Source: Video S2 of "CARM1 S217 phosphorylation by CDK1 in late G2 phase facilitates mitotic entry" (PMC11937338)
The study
The authors use cultured mouse fibroblasts to ask what the arginine methyltransferase CARM1 does in the cell cycle and how it relates to the kinase CDK1. They deplete CARM1 with siRNA, knock it out, or block its enzymatic activity with the inhibitor EZM2302.

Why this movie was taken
It is the inhibitor experiment, a representative time-lapse of dividing 10T1/2 cells stably expressing GFP-histone H2B (green), which labels chromatin. Left panel: control; right panel: EZM2302. Cells were treated for 72 h before filming. Widefield microscope, 37 °C; the methods give one image every 3 min for 5 h. No clock or scale bar is visible in the frames seen. A white arrowhead appears in each panel, apparently pointing out a cell to follow; the paper does not explain it. The right panel is blank in the last frame, with no reason given, so the panels may not run for the same length.

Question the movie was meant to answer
Does inhibiting CARM1 affect mitotic division or its timing, and if so, how?

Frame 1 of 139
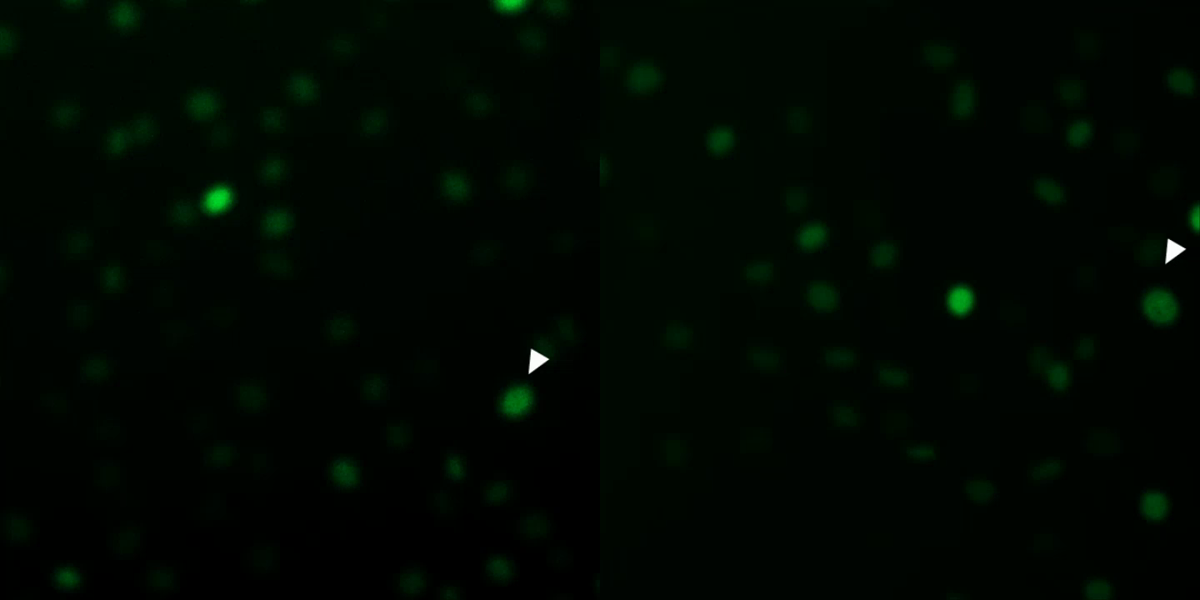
These are proliferating mouse fibroblasts whose chromatin carries GFP-histone H2B, so the signal reports where the DNA is and how tightly it is packed; cytoplasm, spindle and cell borders are unlabelled. In a normal division, CDK1 with cyclin B drives chromosome condensation and nuclear envelope breakdown. Spindle microtubules then align the chromosomes at a metaphase plate, and once kinetochores are properly attached, APC/C triggers cyclin B destruction and sister separation. CARM1 methylates arginines on histone H3 and many non-histone proteins. After 72 h of EZM2302, the treated cells have probably lost much of the non-histone methylation; in other work this inhibitor left the H3R17 and H3R26 marks almost unchanged [PMC12576987], so a histone effect should not be assumed. The question is whether the cells still enter, align and exit mitosis on schedule.

Most cells in both populations are in interphase, with smooth round or oval nuclei and no clear plates or separating chromatid sets. The two marked cells also still have whole, rounded nuclei. The treated one is large and faintly mottled, which would fit replicated chromatin in G2 or beginning to condense in prophase, but one widefield frame cannot settle that. The few very bright nuclei may simply express more H2B-GFP or be more compact; brightness alone does not stage them. No inhibitor effect can be judged yet.

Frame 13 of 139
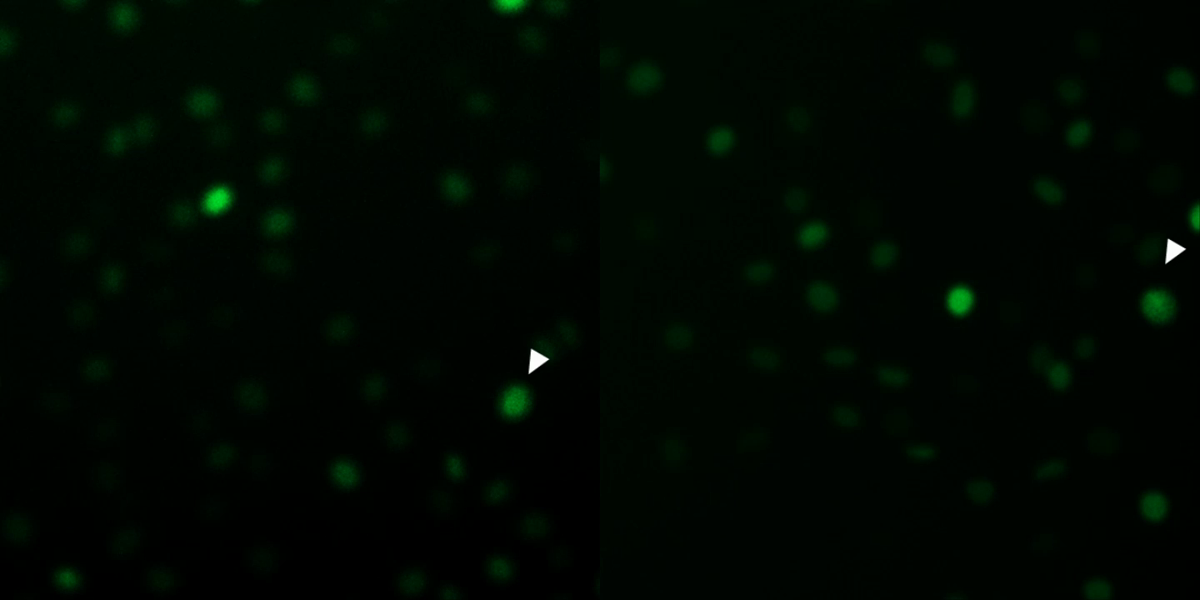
The treated marked cell is probably condensing its chromosomes. Its H2B-GFP has become more unevenly packed, with a brighter patch on one side of a coarsely mottled nucleus, while the nucleus stays round and its outline looks slightly tighter. This modestly strengthens the earlier late G2 or prophase reading. At this stage, rising CDK1–cyclin B activity and condensin normally compact the replicated chromatin inside a still-intact envelope. A small rotation or focus shift could also contribute, and the envelope itself is unlabelled.

The control marked cell has shifted slightly and looks a little brighter and rounder, but it shows no plate or separating chromatids, so its stage stays open. The surrounding nuclei are essentially unchanged.

Both marked cells change in one step midway through the interval, so the movie probably holds each acquired image for several frames. The real time elapsed may therefore be short, and neither cell's timing can be compared yet.

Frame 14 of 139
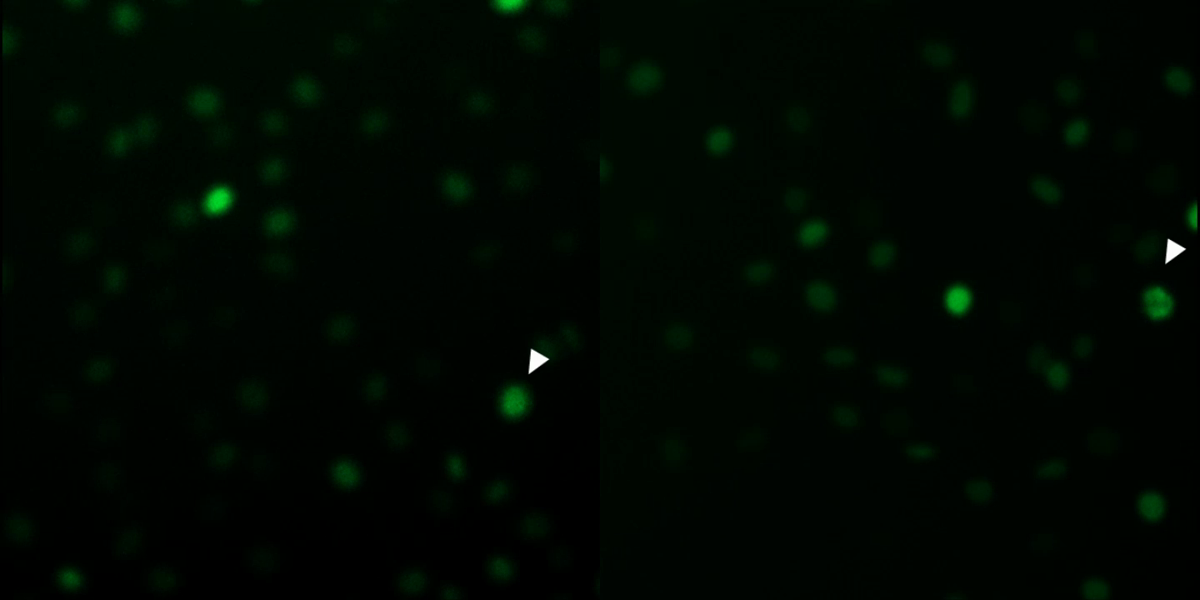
The treated marked cell is now clearly condensing its chromosomes, so it has reached prophase, probably late. Its H2B-GFP has resolved from fine mottling into coarse, bright clumps with dark gaps between them, most obvious toward the nuclear centre. The nucleus is also slightly smaller and its edge less smooth. Condensin is probably compacting the replicated chromatin into discrete chromosomes, many of them still lying along the envelope, as is typical of prophase. The chromosomes still fill a roughly round territory, so the envelope may be intact or just breaking down; without an envelope marker, that moment cannot be fixed.

Neighbouring nuclei keep their texture, which argues against a focus change as the explanation. The whole field shifts slightly, consistent with a newly acquired image, so this step probably took about 3 min.

This cell can therefore begin mitosis with CARM1 inhibited. The control marked nucleus remains smooth and rounded, so the two cells are not at matched stages.

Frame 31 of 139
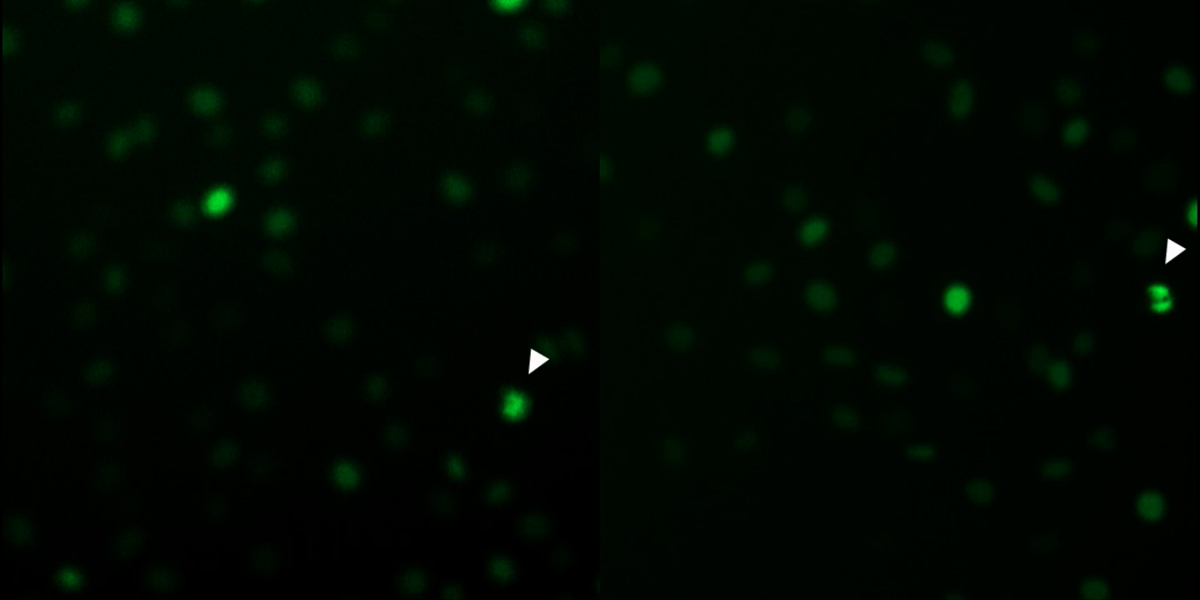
Both marked cells are now in early mitosis, most likely prometaphase. In the treated cell, the round prophase territory has collapsed into a smaller, much brighter, ragged mass, so the nuclear envelope has probably broken down and spindle microtubules are gathering the chromosomes. Its H2B-GFP then forms two dense groups with a dark gap between them, still bridged at one side. This could be mistaken for early anaphase, but no metaphase plate came first and the groups are not moving apart. An open ring of chromosomes around the forming spindle, as seen in other prometaphase cells, fits better.

The control cell has also condensed: its smooth nucleus has become bright, lumpy and notched. It was therefore probably close to mitotic entry earlier, and it seems to trail the treated cell only slightly.

CARM1 inhibition has not prevented condensation or chromosome gathering here. Only a few acquired images seem to have passed, so neither delay nor misalignment can be called; alignment and anaphase onset are the next test.

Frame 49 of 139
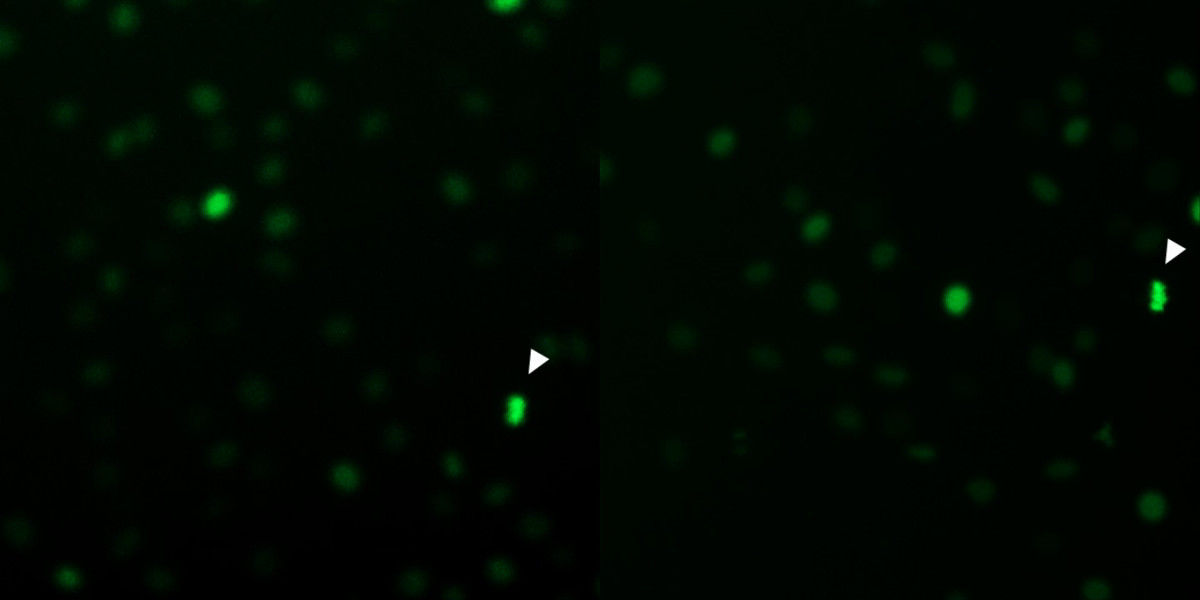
Spindles in both marked cells are now bringing the chromosomes toward the equator. The control cell's notched mass has narrowed through a two-lobed stage into a compact bar, probably a metaphase plate seen edge-on. The treated cell's two groups have closed into a narrow column rather than moving apart, which supports the prometaphase ring reading over anaphase. Its column is still knobby and uneven, so some chromosomes may not yet be fully aligned, though H2B cannot show their attachments. Kinetochore microtubules and chromokinesins are probably driving this congression, and neither cell has begun separating its chromatids.

CARM1 inhibition thus permits near-complete alignment here, with no clear delay yet.

Two unmarked treated cells are also dividing. A dimmer one has condensed its chromatin into a three-armed figure, which appears early in this interval and persists for about three acquired images, roughly 9 min. That shape can mark a tripolar spindle, but an unfinished or tilted prometaphase could look the same. A very faint one has tightened its nucleus into a compact mass and then, in one step, split it into two similarly sized bodies lying parallel with a dark gap between them. This is most likely anaphase, already ahead of both marked cells, although its signal is too weak to show a plate. Neither event can be linked to the drug without comparable control counts.

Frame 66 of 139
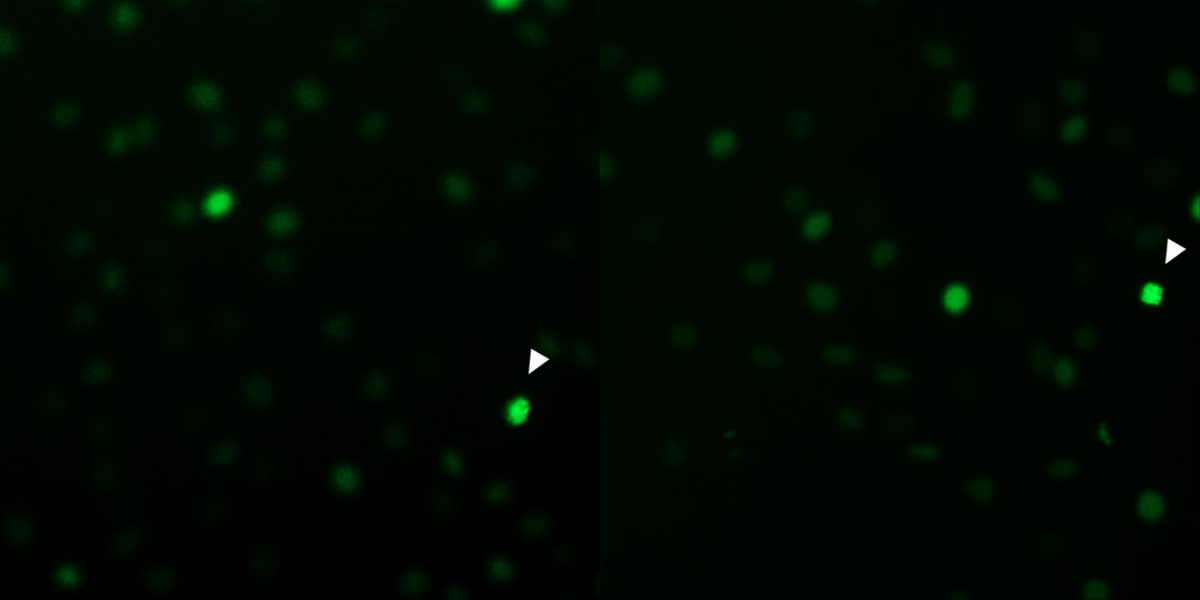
Neither marked cell yet shows two distinct chromatid sets, but the treated cell is probably on the verge of anaphase or just starting it. Its narrow column has changed stepwise into a compact, nearly square block with faint internal gaps, about a quarter shorter and a third wider than before. Tilt alone should preserve a round plate's full diameter, so sisters beginning to part while each set bunches toward its pole fits best; regrouping of unaligned chromosomes is still possible. The control's bar has broadened more modestly into a notched oval. Its spindle is probably tilting or turning, so its chromosomes may still be on a plate, though late prometaphase remains possible.

The spindle checkpoint may still be restraining APC/C in the control, though H2B cannot report that. No inhibitor-specific delay is evident.

The dim treated cell keeps its three-armed figure for most of this interval, and only near the end narrows it into a bent bar. That weakens the tripolar reading in favour of slow alignment or a turning spindle. The very faint treated cell's two bodies move steadily apart, their spacing growing by over a third, as expected of chromatids in anaphase rather than of random clumps.

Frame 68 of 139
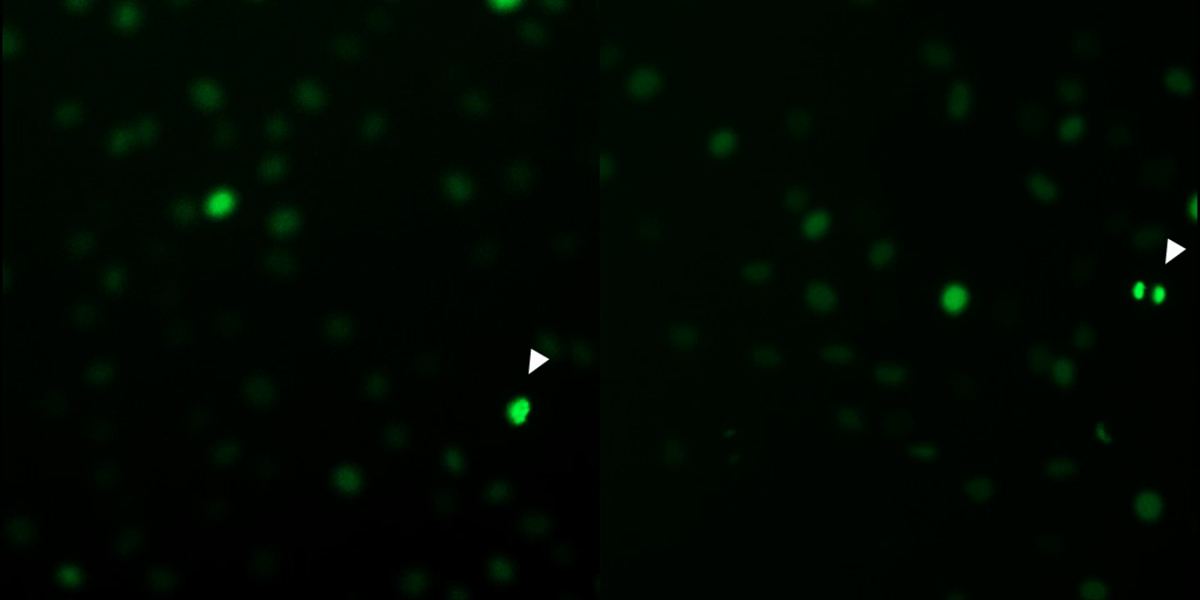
The treated marked cell is in anaphase: its single chromatin block has become two compact, similarly sized sets with a clear dark gap between them. In other animal cells, once the checkpoint is satisfied, APC/C–Cdc20 destroys securin and cyclin B. Separase then cuts cohesin, while shortening kinetochore fibres and spindle elongation pull the sisters apart. The whole field shifts again, so this probably took one acquired image, about 3 min.

The sets parted across the long axis of the earlier column, so that column was probably a plate seen edge-on, and the square block was most likely its first opening. No lagging chromosome or bridge is visible, though a thin one could escape widefield.

The control cell is still one notched mass. CARM1 inhibition therefore did not block anaphase here, and this treated cell, which seemed to condense slightly earlier, separated first. One pair cannot establish faster timing.

The dim treated cell's bent bar is now a smoother crescent, still unseparated, while the very faint cell's two sets take a further step apart.

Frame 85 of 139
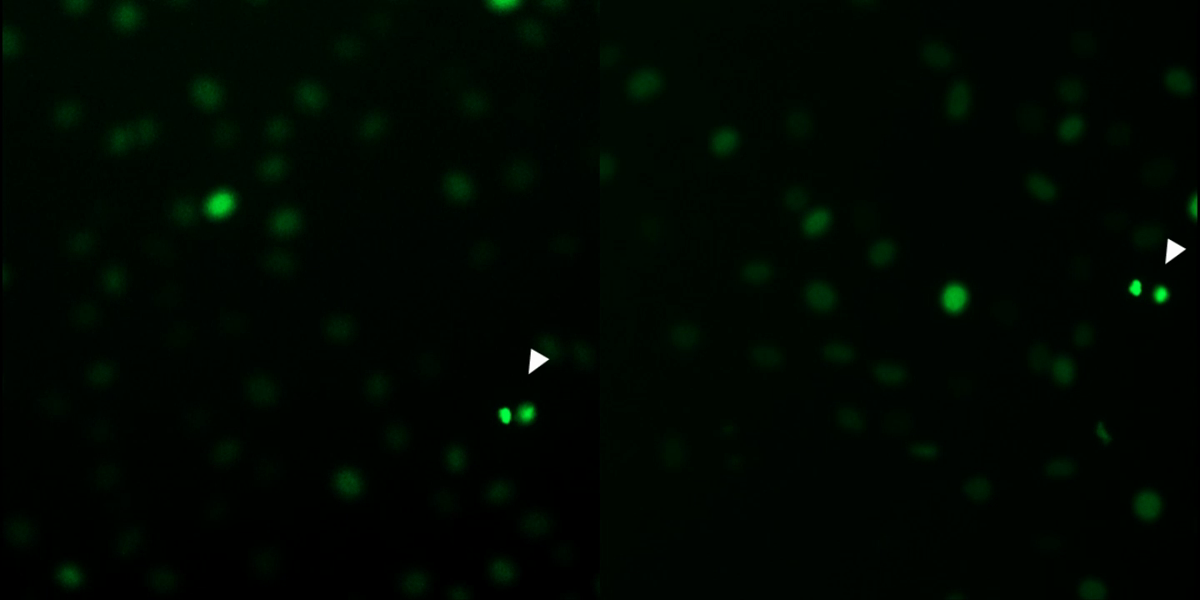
The control cell has now entered anaphase as well. Its notched mass split in one step into two sets of chromatids, which then moved slightly farther apart, so separase has probably cut the cohesin and the spindle is pulling the sisters toward opposite poles. One set is sharp and the other blurred, as expected if the spindle is tilted through the focal plane, so their true separation is underestimated. My late prometaphase option for the notched oval now looks less likely; it was probably a tilted metaphase plate.

The treated cell's sets have also moved farther apart and remain compact, with no visible bridge or laggard, consistent with mid-to-late anaphase. The control trails it by one acquired image, roughly 3 min, similar to its apparent lag at condensation. This pair therefore gives no sign that CARM1 inhibition slows alignment or anaphase onset, although cytokinesis is still unseen.

The dim treated cell's crescent is thinner but unseparated, so it may be held before anaphase. The very faint treated cell's two sets have moved still farther apart, and they are dimming and softening. Neighbouring nuclei do not fade with them, so this is probably telophase, with chromatin loosening in two daughter nuclei.

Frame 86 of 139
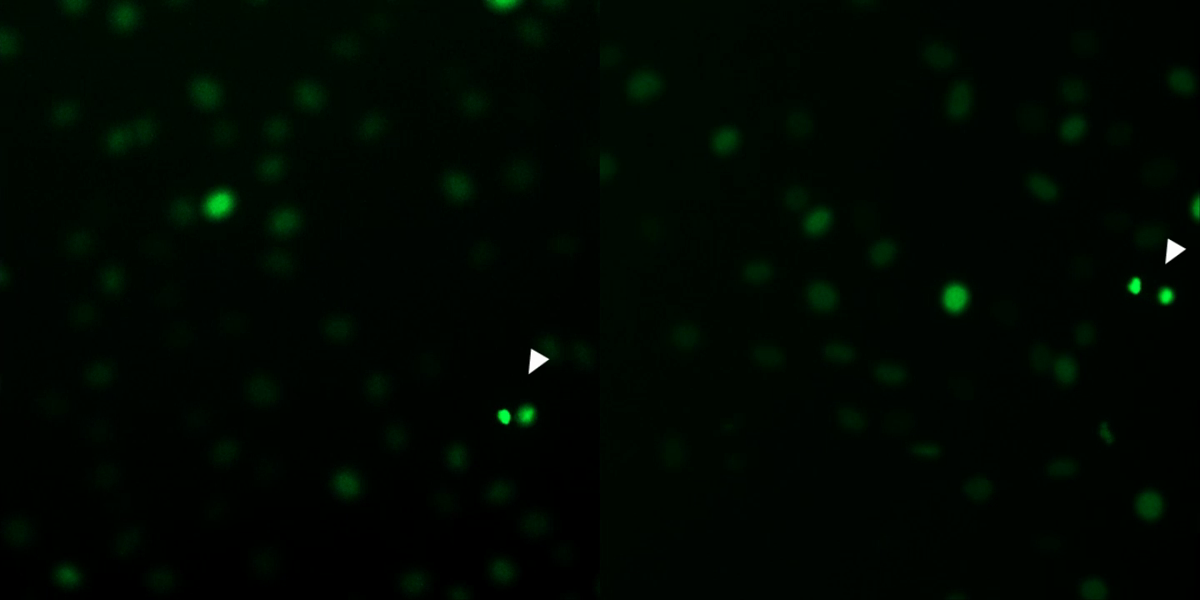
The treated cell is in late anaphase or early telophase, still driving its two chromatid sets apart. In one step, probably one acquired image of about 3 min, the distance between them grows by roughly a quarter. After allowing for the slight drift of the surrounding nuclei, both sets have moved outward. With the sets already well separated, spindle elongation by midzone sliding motors and cortical pulling is the likely driver, although daughter cells beginning to spread could contribute and the poles are unlabelled. The sets remain compact, with no visible bridge or laggard, so the chromatin has not yet visibly decondensed.

The control's sets barely separate further. Its tilted spindle could hide movement in depth, so this is not evidence of faster segregation under the inhibitor.

The dim treated cell's crescent has become more irregular and knobby but remains one group. Its chromosomes may be shifting or the plate turning, and continued waiting before anaphase still fits.

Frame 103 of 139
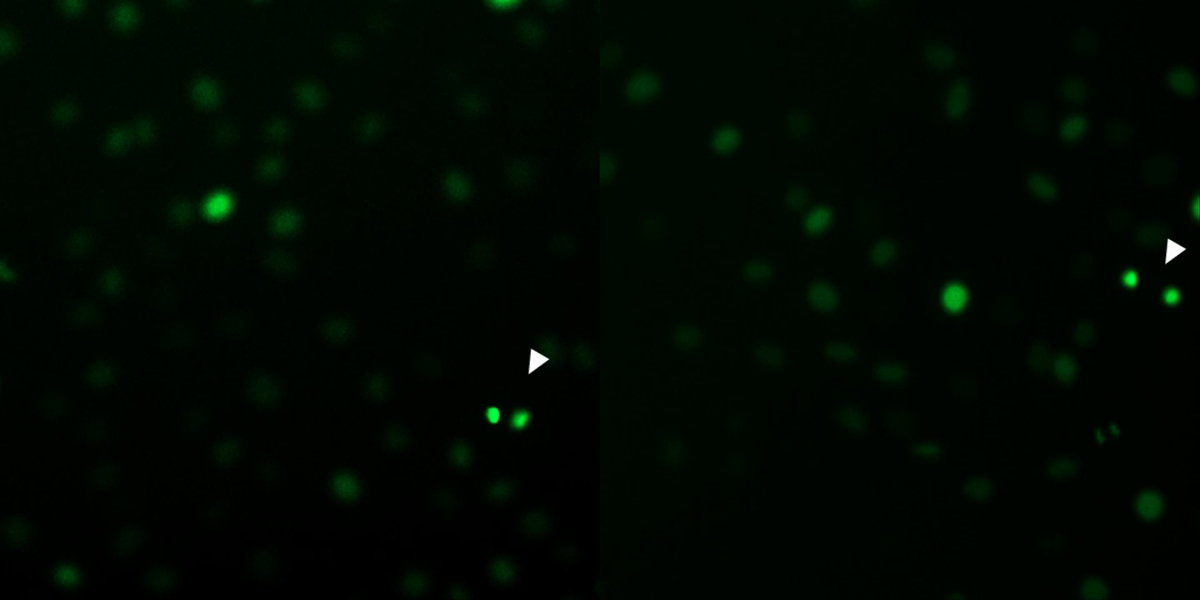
The dim treated cell has now entered anaphase: its single knobby bar split in one step into two slim, roughly parallel chromatid sets with a clear gap between them. Its spindle was therefore working as a bipolar one by then. If each acquired image is 3 min, separation came about 33 min after the three-armed figure first appeared. The marked cells took about 24–27 min from nuclear collapse to anaphase, so this cell was somewhat slower, mostly because the three-armed stage lasted so long. No bridge or laggard is visible, although its faint signal could hide one.

The very faint treated cell has meanwhile moved on to mitotic exit: its two sets have roughly doubled in area as they dimmed, while their summed signal hardly changed. Chromatin is therefore spreading within two re-forming nuclei rather than being lost, which argues against apoptotic fragments.

The marked treated cell's sets are about a third farther apart and have become rounder, probably reflecting telophase compaction as the daughters separate and begin re-forming nuclei. Neither set has visibly enlarged, so decondensation is not yet evident. The control's sets have also parted more, and its blurred set has sharpened, consistent with a tilted spindle levelling into focus. It still trails the treated cell modestly, so the marked pair shows no inhibitor-induced slowing.

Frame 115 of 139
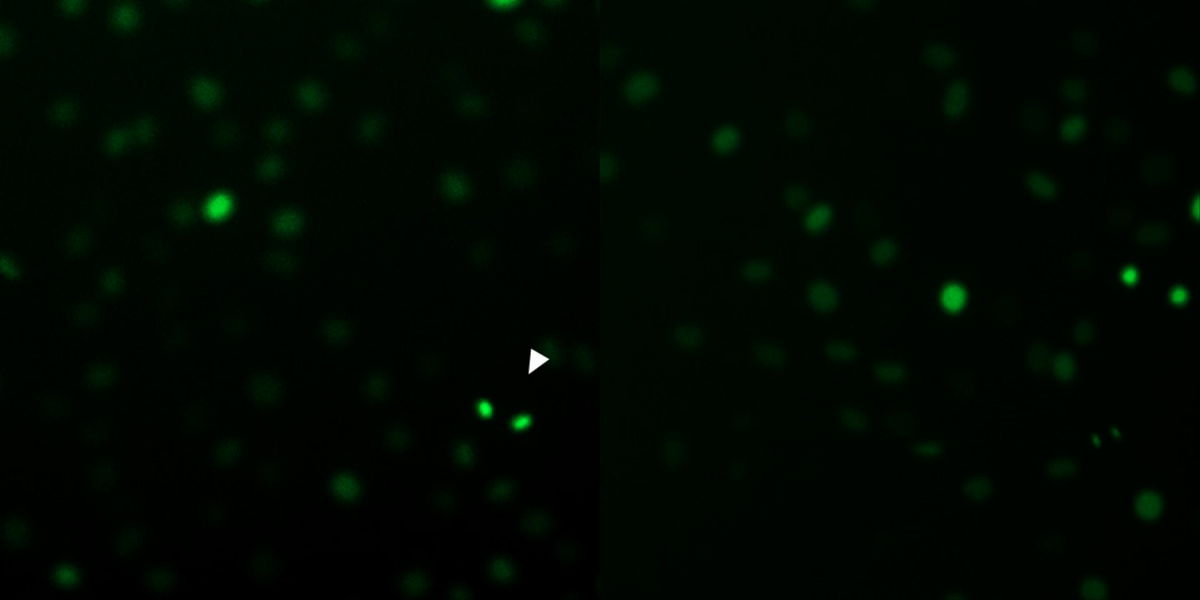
Four cells have now carried chromatid segregation far enough to keep two separate sets, and they are at successive stages of mitotic exit. In the marked treated cell, separation is slowing: two steps, probably about 6 min in all, widen the gap by nearly a fifth, more in the first. Spindle elongation is therefore probably ending, with daughter-cell movement perhaps taking over. Its chromatin is rounder and slightly dimmer, which may be the first loosening as phosphatases reverse CDK1 phosphorylation and nuclei re-form, but focus could contribute.

The control's sets part by about two fifths and turn relative to each other. Both are now sharp ovals, so some of this gain may be the tilted spindle levelling, as suspected earlier. The dim treated cell's slim sets also separate further, mostly in the first step, with no visible laggard. The very faint treated pair, furthest along, persists as two diffuse, similarly sized daughter nuclei that continue to drift apart.

CARM1 inhibition thus still permits two-way segregation in all three treated cells seen dividing, without clear slowing of the segregation itself. Cytokinesis remains unlabelled.

